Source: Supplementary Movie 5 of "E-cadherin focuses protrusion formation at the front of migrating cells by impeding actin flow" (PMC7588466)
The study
The authors film primordial germ cells (PGCs) migrating in living zebrafish embryos. These cells move using blebs, transient actomyosin-dependent protrusions. The authors alter cell-cell adhesion and other factors and examine actin, blebs and migration paths.

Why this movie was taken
To examine how actin and bleb positions relate when the guidance cue is no longer localised. PGCs were made to express the chemokine Cxcl12a, which normally guides them, at a uniform high level by injecting cxcl12a-nanos3'UTR mRNA. Embryos were 7–9 hours post fertilization. After a title card, there are two panels of the same cell. Left: actin (LifeAct-EGFP), colour-coded by intensity (no colour key in the frames shown; in the paper's other colour-coded movies blue is low and red is high). Right, grey: cell membrane (farnesylated mCherry) and nucleus (a co-injected nuclear marker, labelled mScarlet-i-nls, identifying cells that received the chemokine mRNA). Frames every 5 s; clock in seconds, reading 190 s at the end. Scale bar 10 µm.

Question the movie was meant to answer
In a PGC expressing Cxcl12a, how is actin distributed around the cell, and where and when do blebs form?

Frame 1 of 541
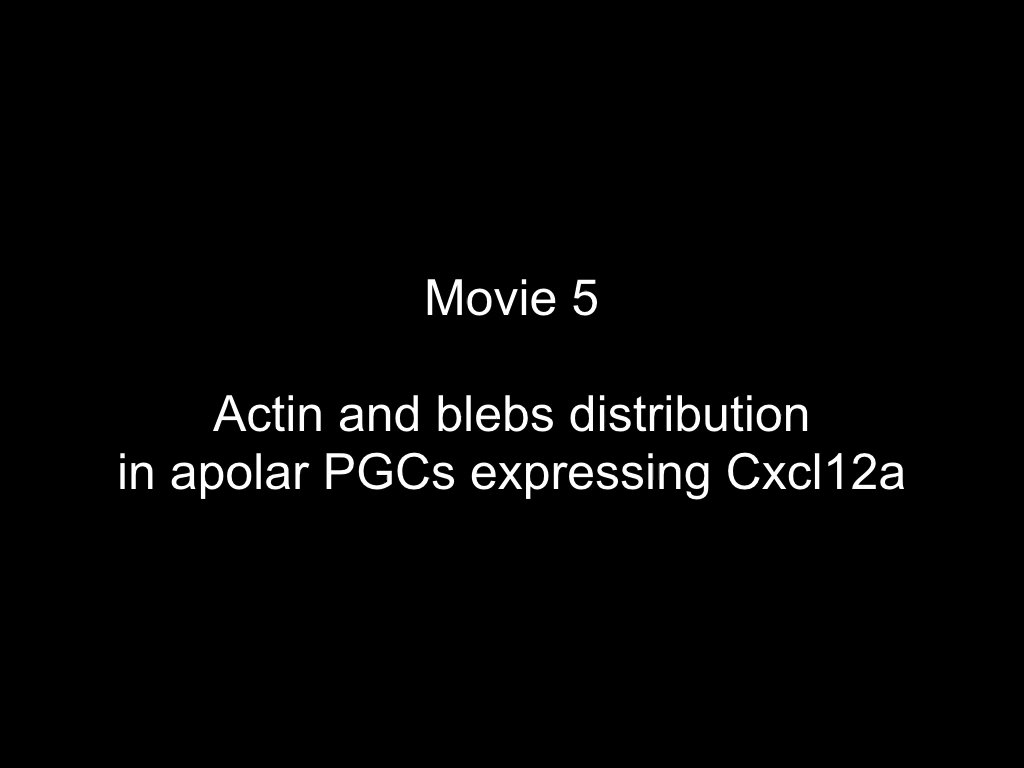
Zebrafish primordial germ cells are single cells that crawl between somatic cells toward the future gonad, and the system here is the cortex of one such cell. Under the plasma membrane lies a contractile actomyosin layer. From other work, myosin contraction raises pressure in the cytoplasm, and where the membrane detaches from the cortex or the cortex breaks, cytoplasm flows in and inflates a bleb that is at first poor in actin. Actin then reassembles beneath the bleb membrane, and the bleb either retracts or becomes part of the advancing front. In polarized germ cells, blebs and actin are concentrated at the front, and Cxcl12a, sensed through the receptor Cxcr4b, biases the direction of that front.

Here the germ cells make Cxcl12a themselves, because the nanos 3'UTR restricts expression of the injected mRNA to them. Receptors all around the cell should therefore meet abundant ligand with no useful gradient. The test is whether cortical actin and blebs still share a preferred side, lose one, or shift position over time.

No cell is visible yet, only the title card. It calls these cells "apolar", which is the authors' classification; the LifeAct and membrane signals still have to show it.

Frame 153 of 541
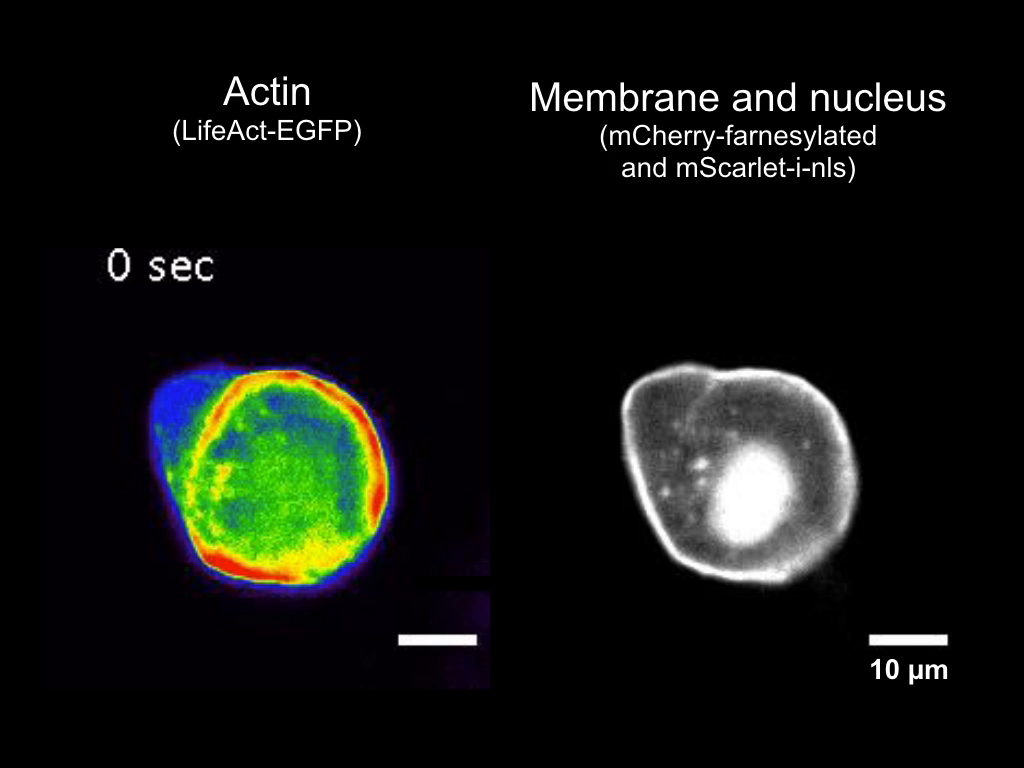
The germ cell is already carrying a bleb when the recording opens. Its membrane stands about 7–8 µm beyond the old cortex on one side, and the bulge is filled with cytoplasm holding little LifeAct signal. A band of actin still runs beneath it, along the line where the cell edge probably lay before. This fits membrane detaching from a largely intact cortex, with cytoplasm pushed through or around it. The band is thinner and patchier at the lower end of the bleb base, possibly a local break, though one optical section cannot show whether cytoplasm entered there. With no actin rim at the bleb's outer edge beyond a few faint specks near that lower end, the bleb is probably young, but a single time point cannot show whether it is still growing.

Elsewhere, cortical actin surrounds almost the whole cell, with the strongest stretches on the sides away from the bleb. That is not the front-concentrated actin of a polarized cell, although one bleb cannot show whether the cell has a preferred side. The bright nucleus identifies it as a recipient of the chemokine mRNA.

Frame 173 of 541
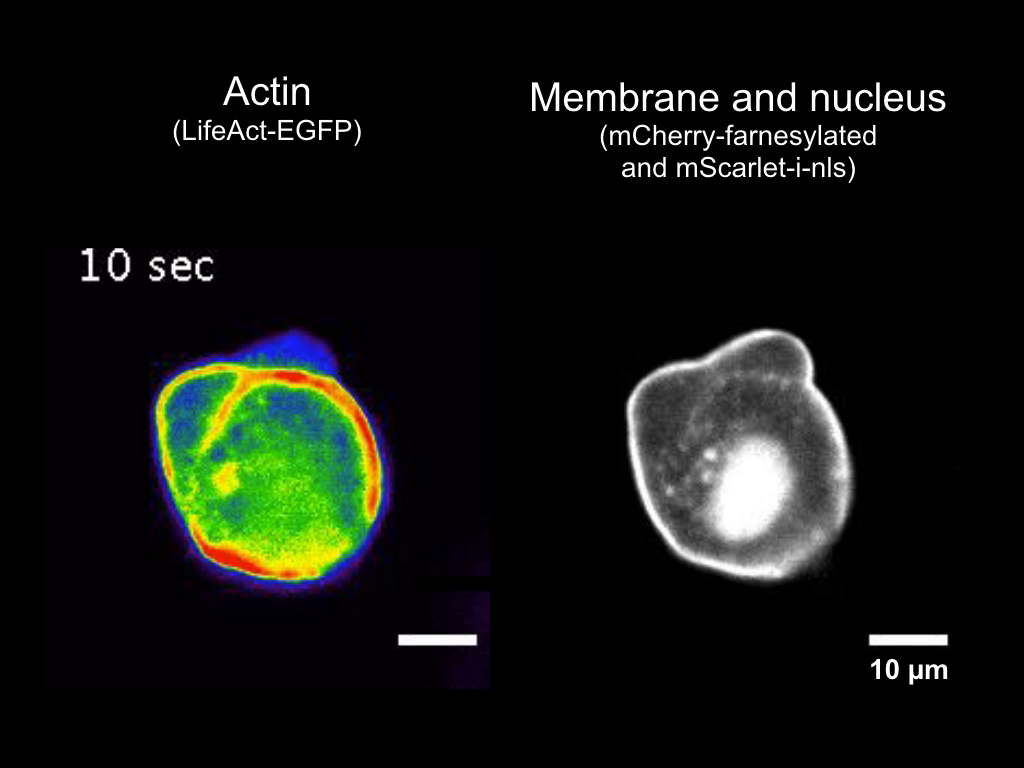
The germ cell is stabilising its first bleb while inflating a second beside it. Within 5 s a thin actin rim lines the first bleb's membrane, and by 10 s it is a strong, nearly continuous cortex. That supports the earlier reading that the bleb was young; it has stopped expanding and has not retracted. The old cortex at its base is being lost from the weaker lower end, leaving a strut attached only at the top, probably through disassembly or tearing. LifeAct signal inside the bleb also rises, as expected if cytoplasm is mixing through the opening.

The second bleb starts at 5 s as a slight bulge at the first bleb's upper edge and stands about 6 µm high by 10 s, with little actin at its edge. It rises over one of the densest cortical stretches, which still looks continuous, so membrane detachment seems likelier than a cortical break here, although a gap outside this optical section is possible. The two blebs are neighbours, so loss of a preferred side is not yet shown.

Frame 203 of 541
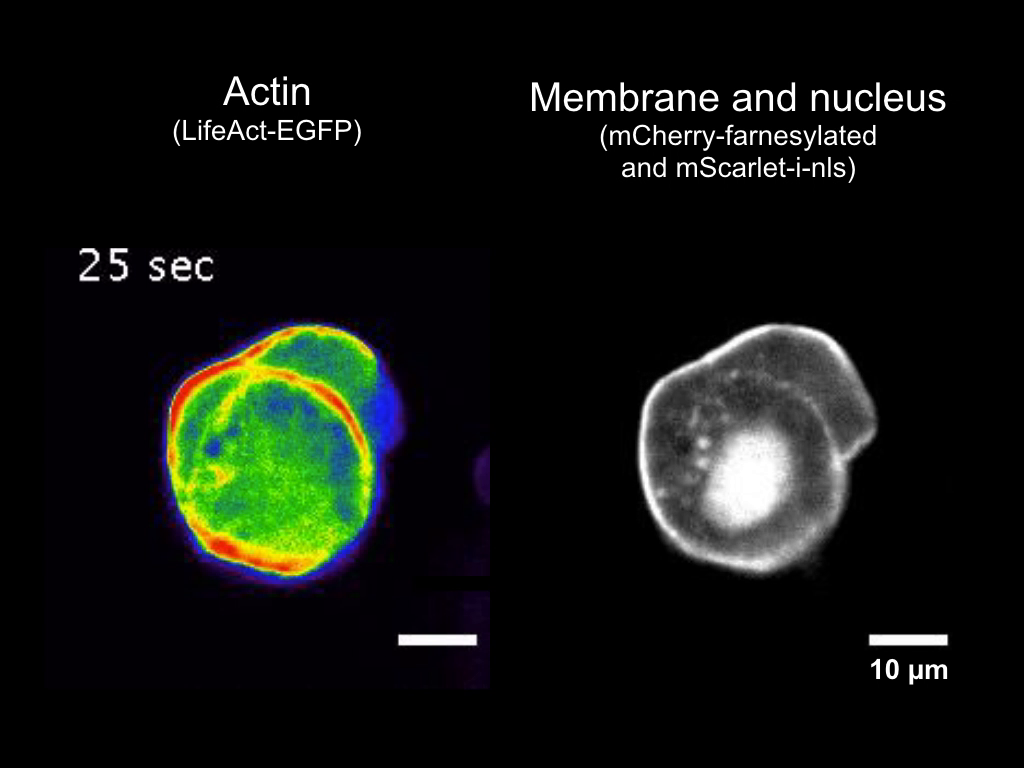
The germ cell is extending its second bleb sideways around its perimeter instead of retracting it. Between 10 and 25 s the bleb's far edge travels roughly 10 µm along the cell, away from the first bleb, while its greatest height rises only from about 6 to 8 µm. The cortex beneath stays continuous in this section, supporting the detachment reading: pressure is probably peeling membrane progressively off intact cortex. The rising LifeAct signal inside the bleb fits cytoplasm mixing in, perhaps through pores in that cortex or from outside the plane.

Actin reassembles in the same direction. Patches appear at the older end by 15 s, and by 25 s a rim covers most of the bleb, leaving only the advancing tip poor in actin. The new cortex probably anchors the older side, so expansion continues at the bare end. Isolated zebrafish prechordal plate cells show the same behaviour, "circus movements" in which cortex assembles asymmetrically at the bleb neck (PMC2994655). The abandoned cortex is weakening, most clearly in the first bleb's strut. Blebbing is thus shifting position around the cell, though it has not yet reached the opposite side.

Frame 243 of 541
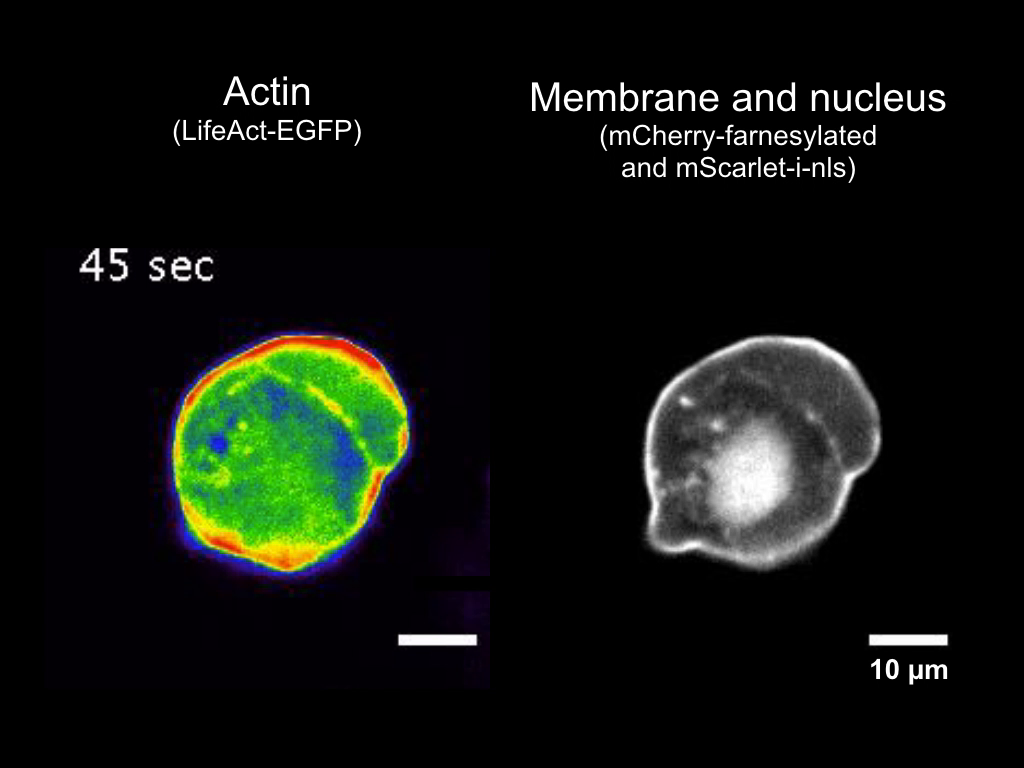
The germ cell is ending its second bleb and starting a third on the roughly opposite side, so blebbing is no longer confined to one neighbourhood. The second bleb's far edge has almost stalled by 30 s. The actin rim thickens over its older part, a separate patch appears near the bare tip at 35 s, and by 45 s actin lines nearly the whole bleb. Nucleation at the tip, as well as spread of the existing rim, probably closes the gap. Meanwhile the old cortex beneath thins into fragments, consistent with disassembly and possibly recycling of its actin.

The third bleb appears as a small membrane bulge at 40 s and reaches about 3–4 µm by 45 s, with little LifeAct signal. It rises beside a dense, apparently unbroken cortical stretch, again favouring membrane detachment. Strong actin persists at both sides and the nucleus barely shifts, supporting apolar activity, though repeated switching would strengthen the case.

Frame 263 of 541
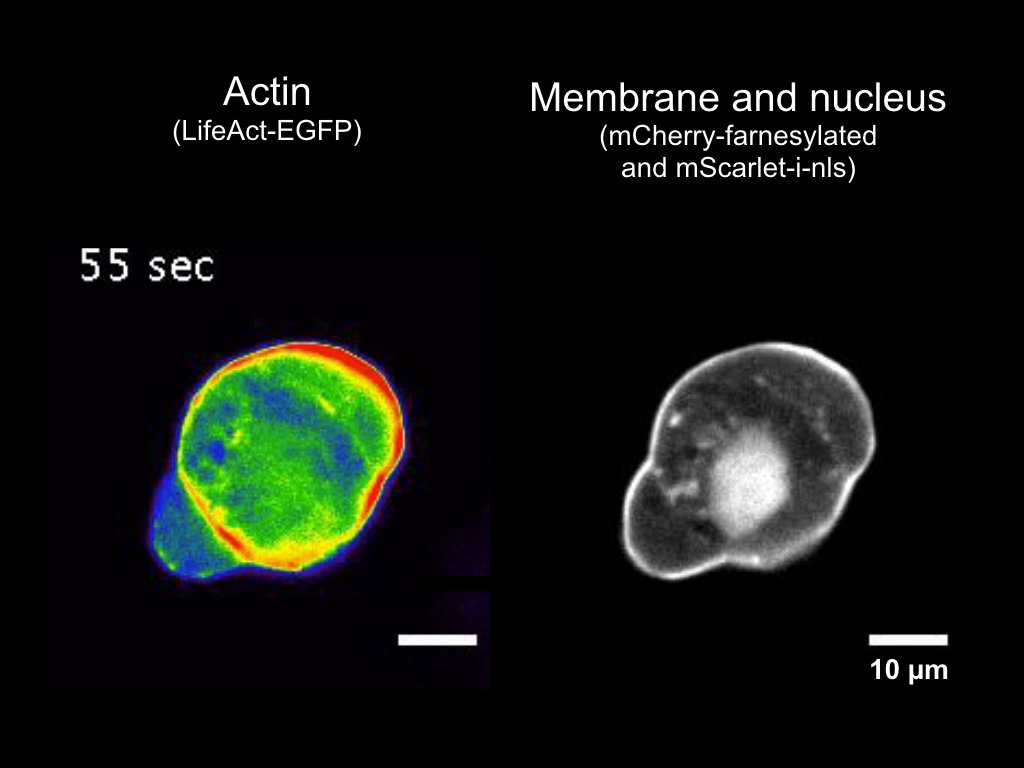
The germ cell is inflating its third bleb into its largest new protrusion here while finishing the cortex of the second. The third bleb grows from about 3–4 µm to nearly 8 µm high between 45 and 50 s. Its tip then stops, and by 55 s only a wider base and an inward-moving old cortex add to it, giving about 8–9 µm. The membrane lifts away while a continuous, dense actin band stays at the bleb base, which strengthens the case for detachment. Cytoplasm probably filters through that band, because LifeAct inside the bleb rises but remains below the level in the cell body. Small LifeAct spots dot the bleb's outer edge only at 55 s, probably the first sites of cortex reassembly. At this frame rate the tip stalls before they appear, so falling pressure or limited membrane supply, rather than the new cortex, probably halts it.

On the opposite side, strong actin now closes the second bleb's last gap and its notch flattens, while its old cortex dwindles to a short fragment. That side also draws in by about 1 µm, consistent with contraction pushing cytoplasm toward the new bleb, though slight drift is possible. The densest actin now lies largely opposite the active bleb.

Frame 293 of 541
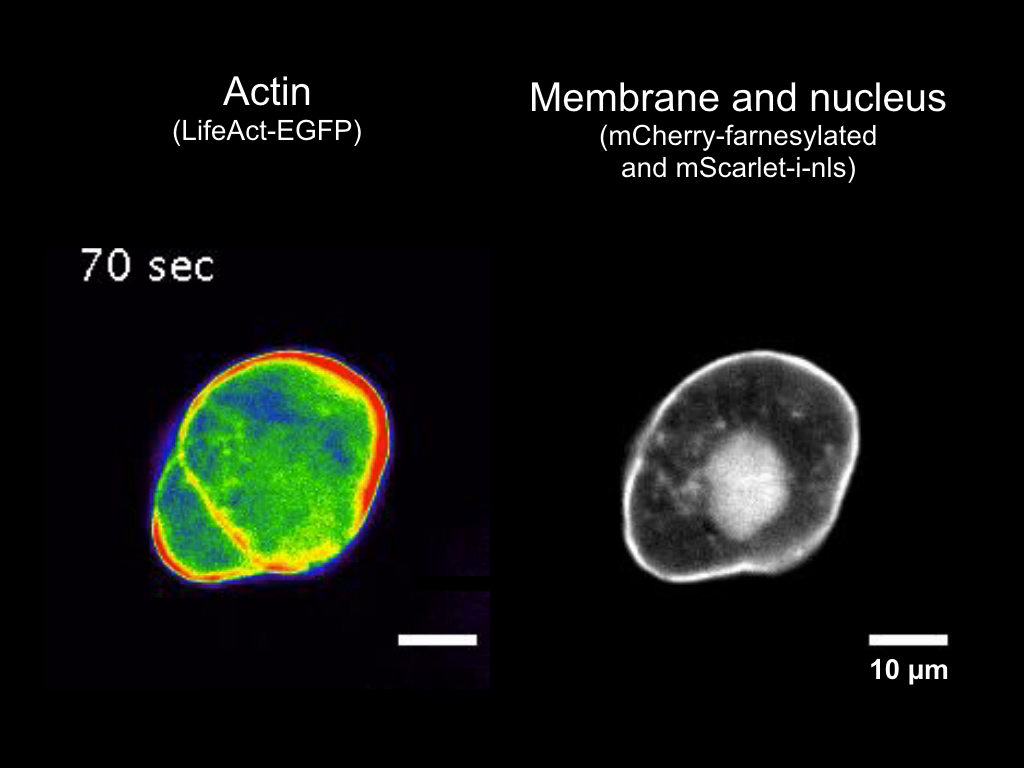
The germ cell is stabilising its third bleb by building a new cortex under it. The earlier LifeAct spots merge into a thin rim at the outer edge by 60 s, which is nearly continuous by 65 s and dense at the tip by 70 s, while the tip barely advances. This supports the idea that they were sites of reassembly. The rim strengthens from the tip toward the bleb's flanks, the reverse of the second bleb, where the tip was covered last. The abandoned cortex at the base stays continuous but thins, consistent with disassembly.

As the rim closes, a new actin-poor pocket opens between the third bleb's flank and the cell body, filling the notch by 70 s. It is probably a fourth bleb or a sideways extension, perhaps spreading from outside this optical section, since its edge is blurred. The opposite side keeps dense actin and draws in by about 2 µm, consistent with contraction driving cytoplasm into this pocket or out of plane. Blebbing has therefore stayed near its latest site rather than switching sides again.

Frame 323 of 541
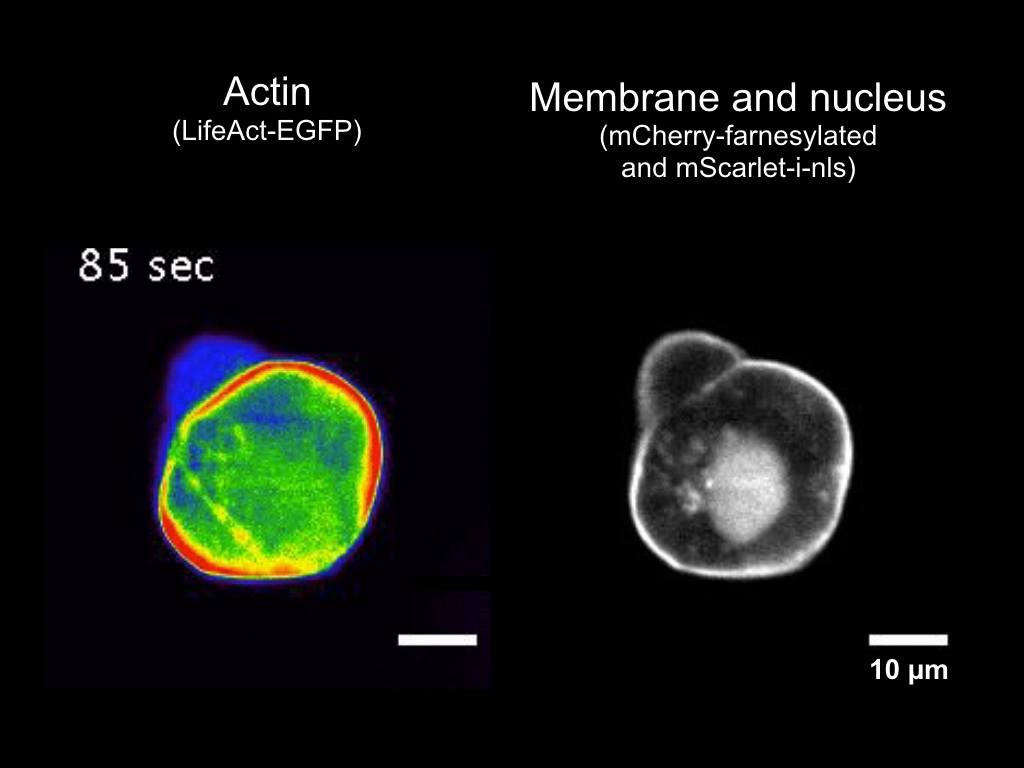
The germ cell pushes out another bleb about a quarter turn around from the third while absorbing the third into its body. Apart from a faint actin-poor fringe at the notch, little changes by 75 s; a dim, blurred bulge follows at 80 s and a rounded bleb 7–8 µm high by 85 s. That fringe adjoins the new bleb, so the earlier pocket was probably its start, possibly spreading in from outside this optical section. The detachment has thus moved on from the third bleb in the same rotational direction as the second bleb's spread, onto membrane that the first bleb had partly occupied.

The cortex beneath the bleb stays continuous, brightens and flattens inward. This favours membrane detachment again and suggests local contraction, with cytoplasm passing through pores or around the plane. The bleb's uniformly low LifeAct signal and missing actin rim show it is young.

The cell body draws in by roughly 1–1.5 µm on the far side and 2 µm at the third bleb, consistent with its volume feeding the bleb. Germ cells elsewhere also keep their volume while distant parts retract (PMC6391022). Meanwhile the third bleb's old cortex breaks down into a beaded strand, weakest at the notch, while its new rim stays dense. Actin is thus strong around most of the body, without a stable front.

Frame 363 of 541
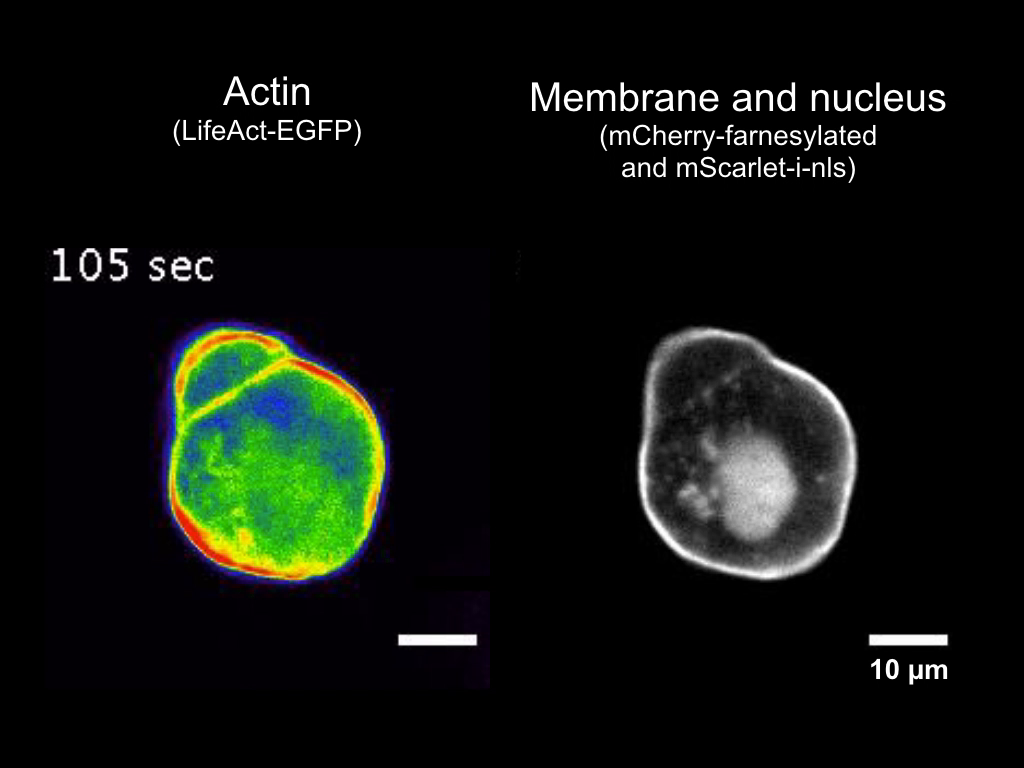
The germ cell is turning its newest bleb into part of its body by building a cortex under the membrane. Separate LifeAct patches line the bleb edge by 90 s, merge into a mostly continuous rim by 95 s, and thicken to near-cortical strength by 105 s, with the flank toward the third bleb filling last. The bleb's top had already stopped advancing at 85 s, when no rim was visible, so the new cortex probably did not stop it; instead it holds the bleb out, which scarcely retracts. LifeAct also rises inside it, as expected if cytoplasm keeps mixing in.

The old cortex at its base stays continuous but thins. The third bleb's strand breaks up and is essentially gone by 95 s, about 30 s after its replacement rim became nearly continuous, leaving diffuse actin near the lower cortex. Disassembly thus lags replacement.

Actin also weakens along the side facing away from the third bleb, while that bleb's former edge stays densest. No new bleb appears, so this is a pause between protrusions in this plane.

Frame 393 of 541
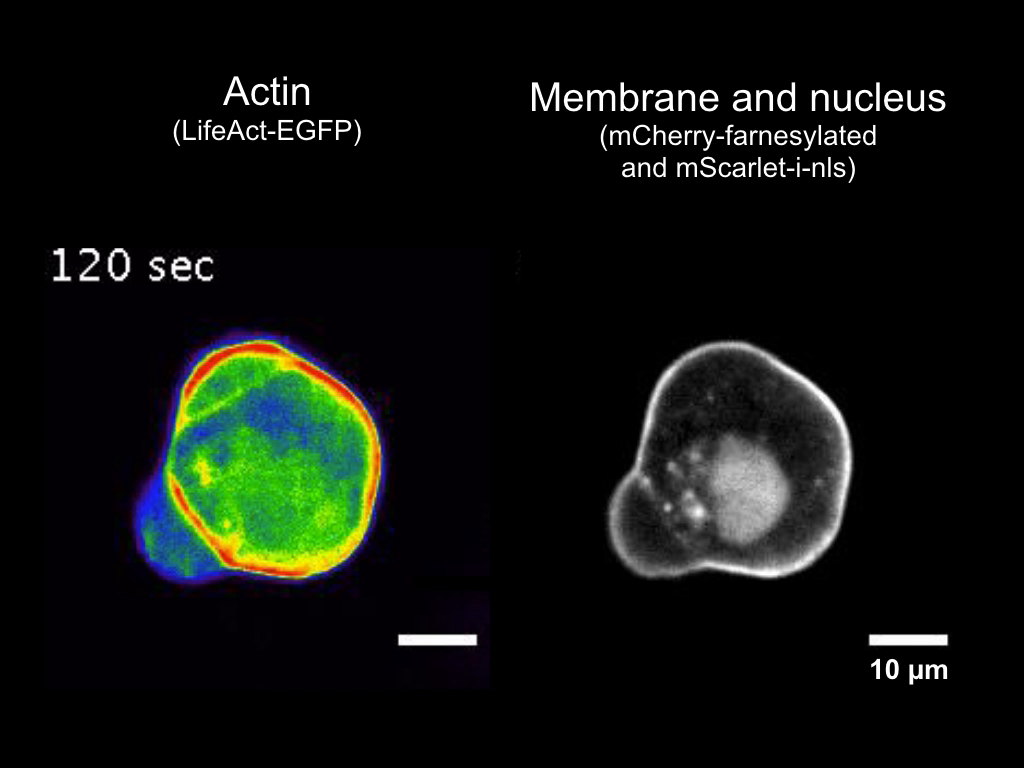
The germ cell ends its brief pause by blebbing again at the third bleb's old site, through the cortex that bleb had rebuilt. A dim, blurred bulge at 110 s, probably entering from outside this optical section, becomes a rounded bleb by 115 s and stands about 8 µm high by 120 s. Reassembly therefore stabilised the third bleb without making its membrane resistant to later detachment.

The dense actin at the base remains continuous and straightens into a taut-looking chord, again favouring detachment over a visible break. Dense cortex probably supplies tension for blebbing; weak membrane attachment may determine where it occurs. LifeAct is low inside the young bleb, but faint flecks at its edge by 120 s may mark early reassembly.

The fourth bleb's rim thickens and draws in by about 2 µm, possibly contributing volume, while its old cortex fades and frays at one end. Strong actin thus lies both beside and far from the active bleb.

